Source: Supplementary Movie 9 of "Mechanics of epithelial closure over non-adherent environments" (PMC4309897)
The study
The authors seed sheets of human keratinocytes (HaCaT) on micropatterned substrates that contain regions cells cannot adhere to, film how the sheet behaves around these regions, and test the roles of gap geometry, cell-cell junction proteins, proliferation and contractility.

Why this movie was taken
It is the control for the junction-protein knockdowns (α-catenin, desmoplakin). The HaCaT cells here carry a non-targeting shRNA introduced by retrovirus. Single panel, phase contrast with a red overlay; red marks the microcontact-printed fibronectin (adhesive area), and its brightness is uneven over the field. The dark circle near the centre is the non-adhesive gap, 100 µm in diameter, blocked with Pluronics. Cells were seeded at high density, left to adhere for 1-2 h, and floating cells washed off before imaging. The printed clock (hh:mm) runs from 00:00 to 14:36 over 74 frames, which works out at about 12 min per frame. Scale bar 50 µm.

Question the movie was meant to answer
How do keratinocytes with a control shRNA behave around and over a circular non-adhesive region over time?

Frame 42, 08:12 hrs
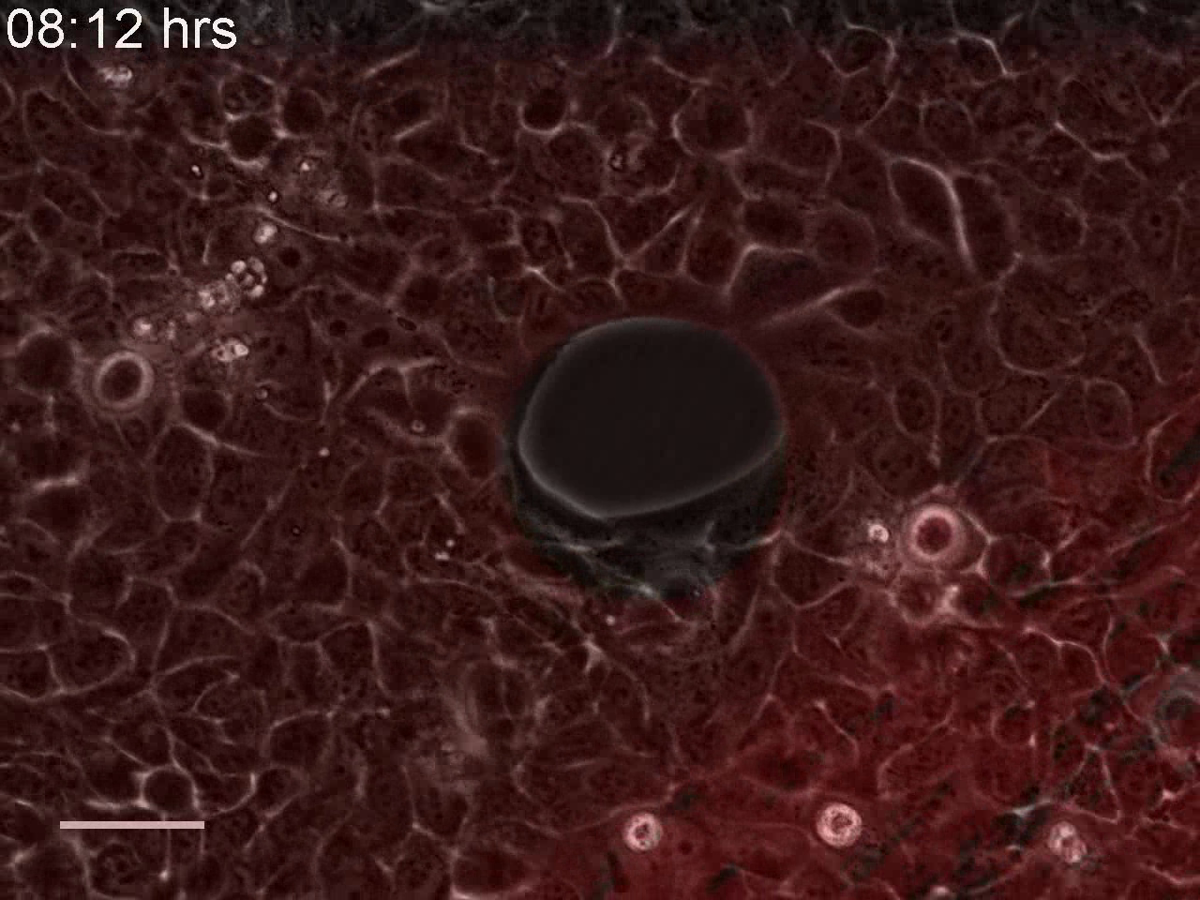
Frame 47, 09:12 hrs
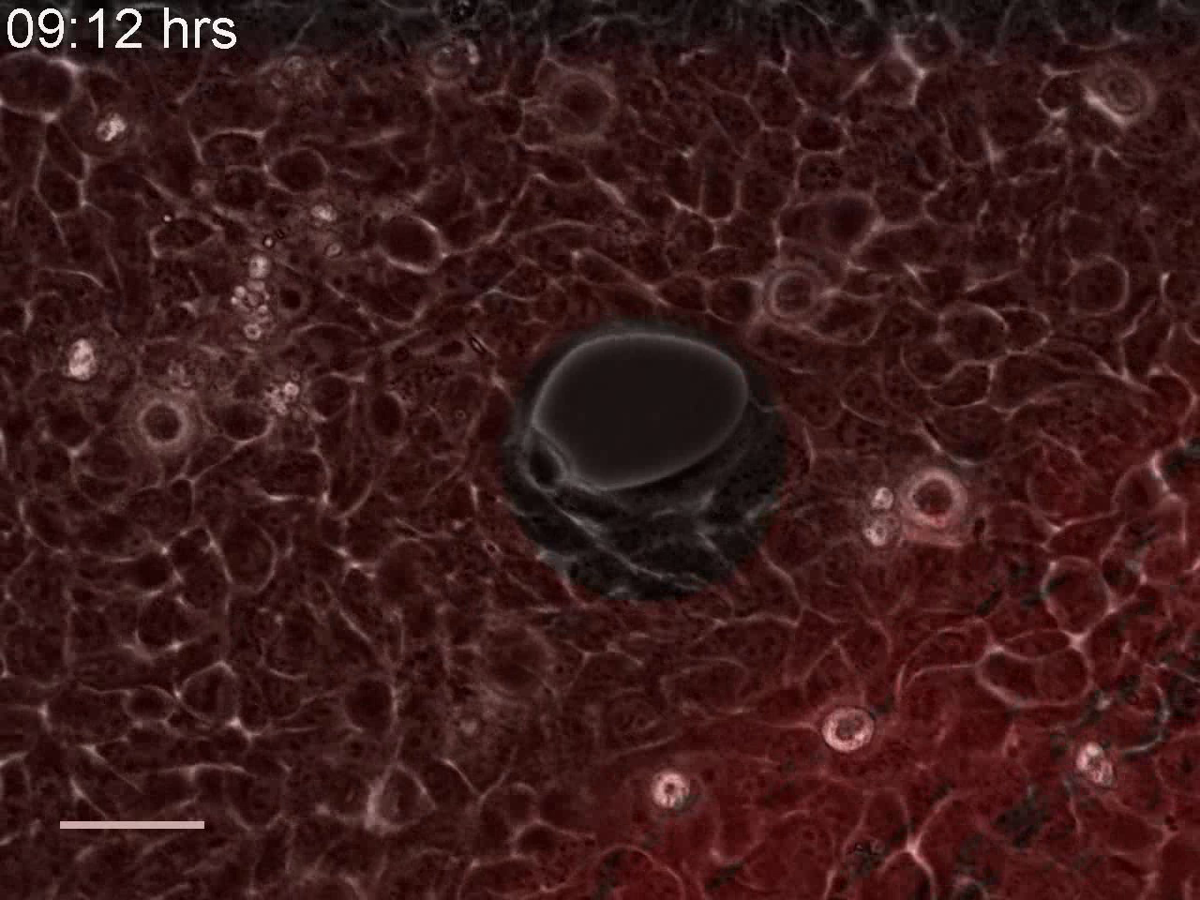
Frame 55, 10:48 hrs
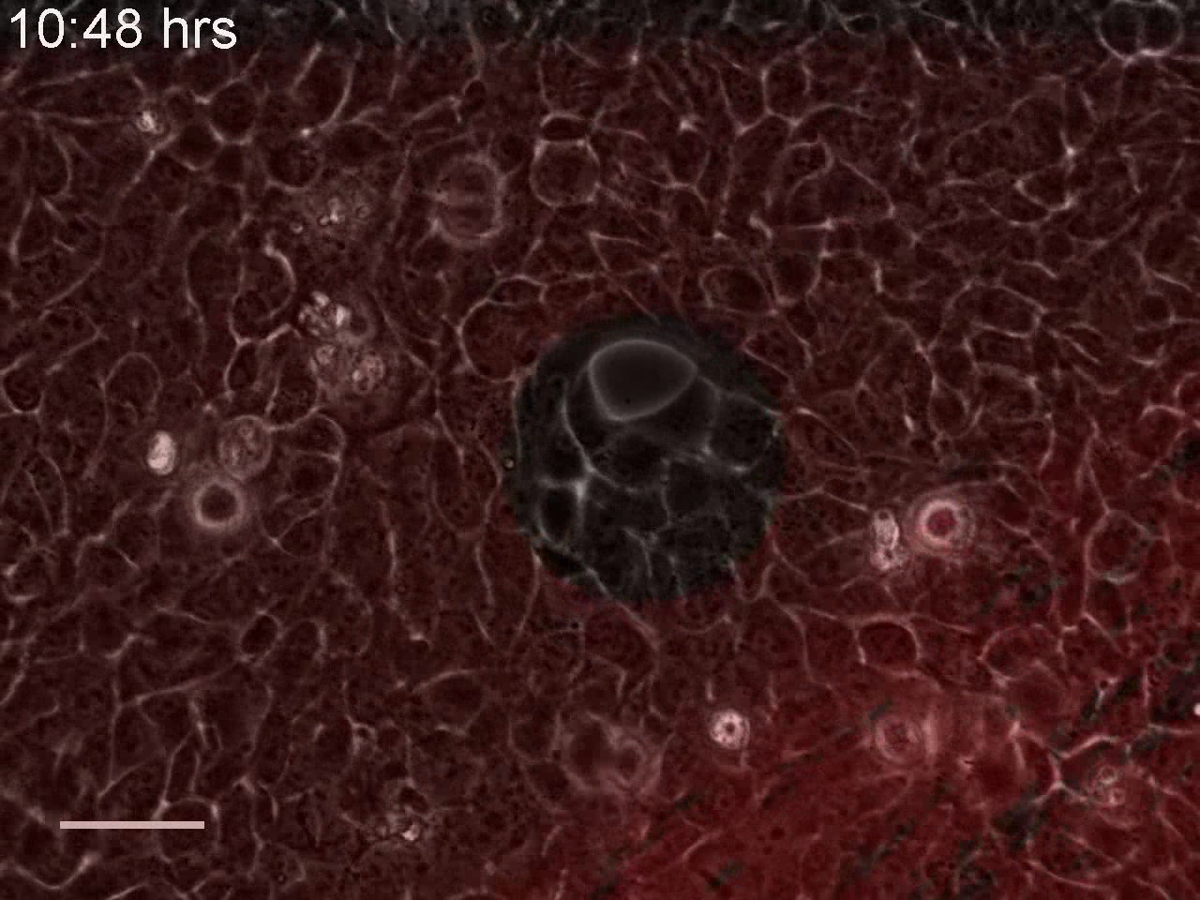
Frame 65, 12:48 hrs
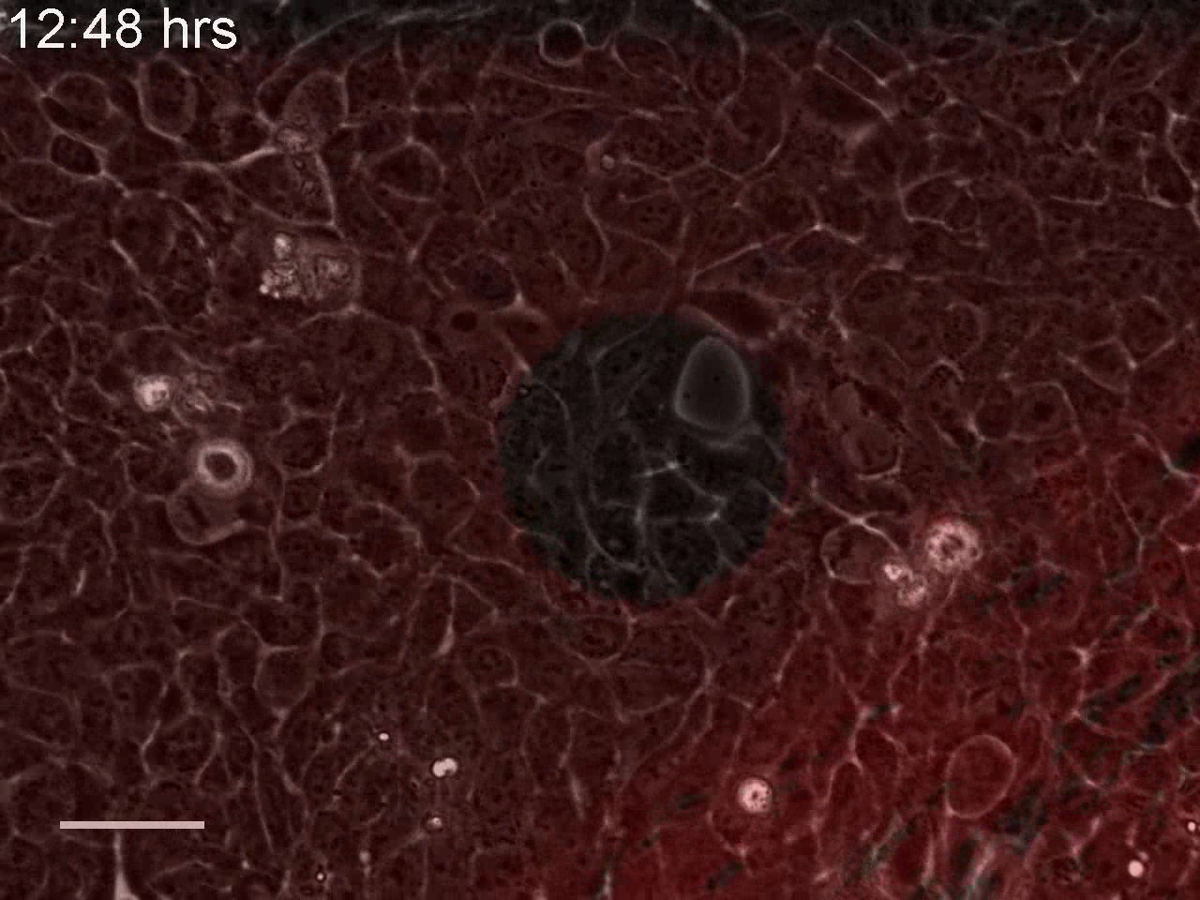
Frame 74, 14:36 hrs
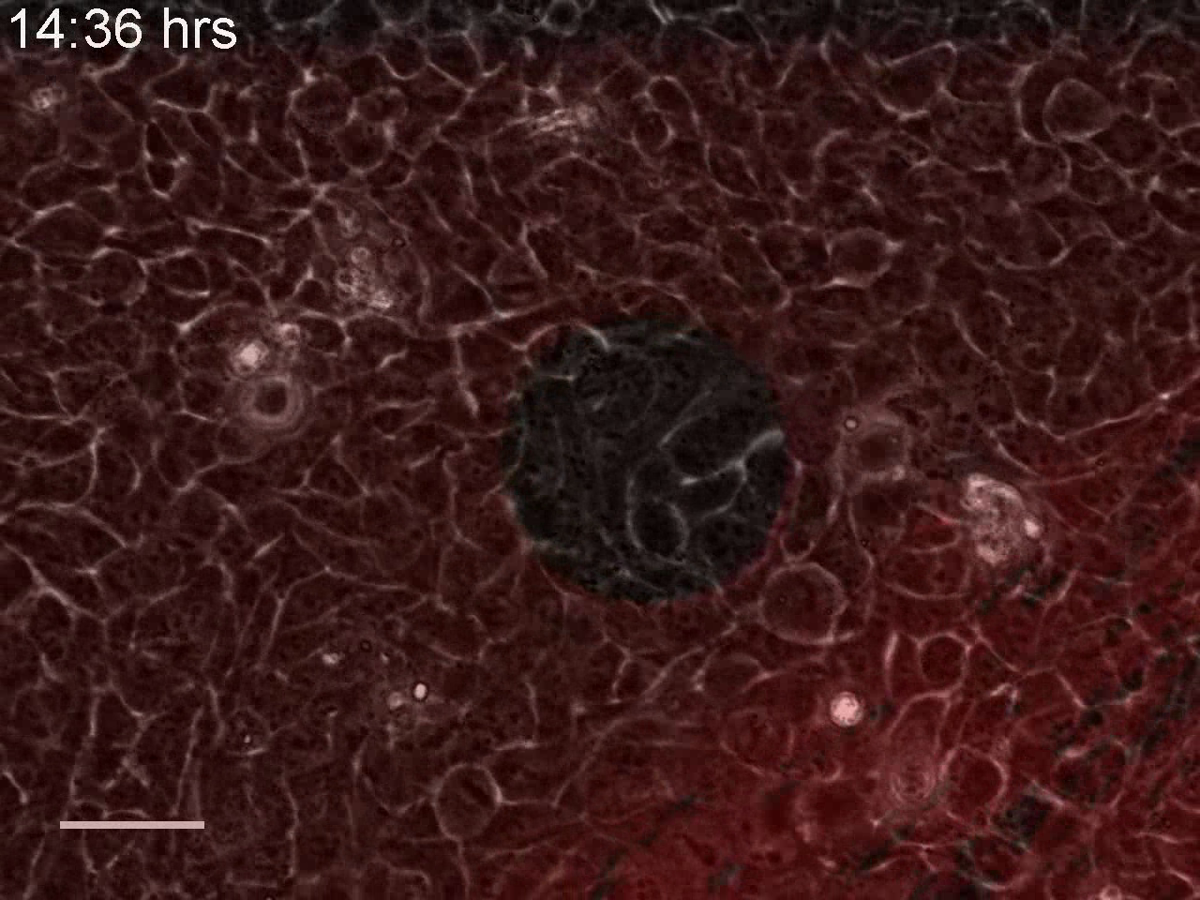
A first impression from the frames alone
A nearly closed roof springs open as one anchoring cell rounds up, then heals. The opening is about 17 by 25 µm at 11:48 and about 32 by 40 µm at 12:24, then recontracts and seals by 14:00. The enlargement is local to a flat cell that draws back and rounds at the fibronectin boundary. The frames show the reopening and the rounding. Mitosis and release of stored tension are inferred. If they are right, a bridge can depend on a single cell at its anchor, and routine mitosis would threaten its integrity.

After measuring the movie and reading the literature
Nearly closed hole triples when edge cell retracts
As a sheet of skin cells was about to seal a hole over a surface it could not grip, one cell at the hole's edge pulled back and rounded up while the hole tripled in area within about 40 minutes, and then the hole closed anyway.

What cannot be shown comes first. Nothing in this phase-contrast movie marks chromosomes or measures tension, so mitosis and stored tension remain inferences. Two checks that could be run went against a general rule that dividing edge cells reopen the hole.

The event itself is real. A keratinocyte roof had nearly covered a patch it could not stick to; the hole was 286 µm². Over three frames it grew to 872 µm², then shrank and sealed at about 14:00. The image neither drifts nor jumps. At the upper right, a flat cell at the hole's edge retracted, became round and reappeared on the fibronectin. Retraction and widening begin in the same 12-minute interval, so which came first is unknown. Part of the added area lay outside the cell's hand-drawn footprint, suggesting that neighbours recoiled as well. A second dark body one frame later could be a daughter cell, but no metaphase plate was resolved. Detachment without division is almost as likely, and a granular body beside the rim beforehand is another possible trigger.

Across the stretches I examined, five edge cells rounded and three of these coincided with widening. One is this event; one is in the desmoplakin-knockdown movie, where the hole doubled; the third, in wild type, was only 26%. Of three clear edge divisions, only one went with widening. In the other two, including one earlier in this same movie, the hole kept shrinking. Even in the knockdown event the hole held steady through much of the rounding and then opened on the far side.

Holes also widened by 13-17% three times with no rounding edge cell in view, in the wild-type and 150 µm movies. Small fluctuations therefore do not need one. The thymidine movie showed no rise above 1.5%, but it is a single movie.

The paper plots such re-widening in Fig. 2a and says that the purse-string relaxes intermittently. I did not find it tied to a single cell in Figs 1, 2 and 4, the supplement or the text read. Mitotic rounding is already known to make epithelial sheets leak. What remains is modest: both reopenings of twofold or more had a rounding edge cell. That is two events, and too few to claim a cause. A chromatin marker with faster frames, scoring every edge division and every widening, would decide it.

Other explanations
(1) Non-mitotic detachment and snap-back onto fibronectin. For: round for about one frame, a spindle on fibronectin at 64, no plate resolved. Against: a second dark body at 64 on the other side of the round cell's place, like a daughter. 40-45%. (2) Purse-string relaxation first, the cell retracting as a result, as the paper's reading implies. For: order unresolved; widenings of 13-17% occur with no rounding edge cell. Against: none of those reaches twofold. 25%. (3) Loss of a neighbour: a bright granular body just outside the upper-right rim at frames 58-61, before the event, may be a dying cell that weakened the rim. 15%, compatible with the others. (4) Only vacated space, no recoil. Against; but the footprint was drawn by hand. 30-40%. (5) Drift, splice or display artefact: excluded.

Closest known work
PMC4309897 (source, opened): nearest. Same: suspended HaCaT gaps re-widen spontaneously, plotted in Fig. 2a and read as intermittent purse-string relaxation. Left as new: that in this movie, and in Movie 8, a twofold or larger rebound coincides with one edge cell rounding. PMC11744050 (opened): mitotic rounding causes leaks in MDCK monolayers, limited by α-catenin phosphorylation; it cites work in which a rounding cell raises tension on neighbours' junctions. Same: division strains adherens junctions. Differs: small leaks in an adherent, closed sheet. PMC7132200 (abstract only): E-cadherin lowered during mitotic rounding in Drosophila. Six searches (titles and abstracts only) gave no report of rounding-linked reopening of a suspended gap.

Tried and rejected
Watershed segmentation leaked and automatic rim tracking collapsed in most movies; both discarded. In a check the Movie 1 traces for frames 40-60 and Movie 8 frame 55 are wrong and not used. No reliable area series exists for Movie 1 before frame 59 or for the main movie before frame 40. My first report counted Movie 3 as unscorable and thymidine as judged by eye; both are now measured, and the Movie 3 result and the Movie 1 rise at frames 63-65 went against a general rounding rule. The claim that routine mitosis threatens the roof is rejected: 2 of 3 clear edge divisions had no effect, and this gap and those of Movies 1 and 8 sealed or nearly sealed. Too few events for a statistical test.

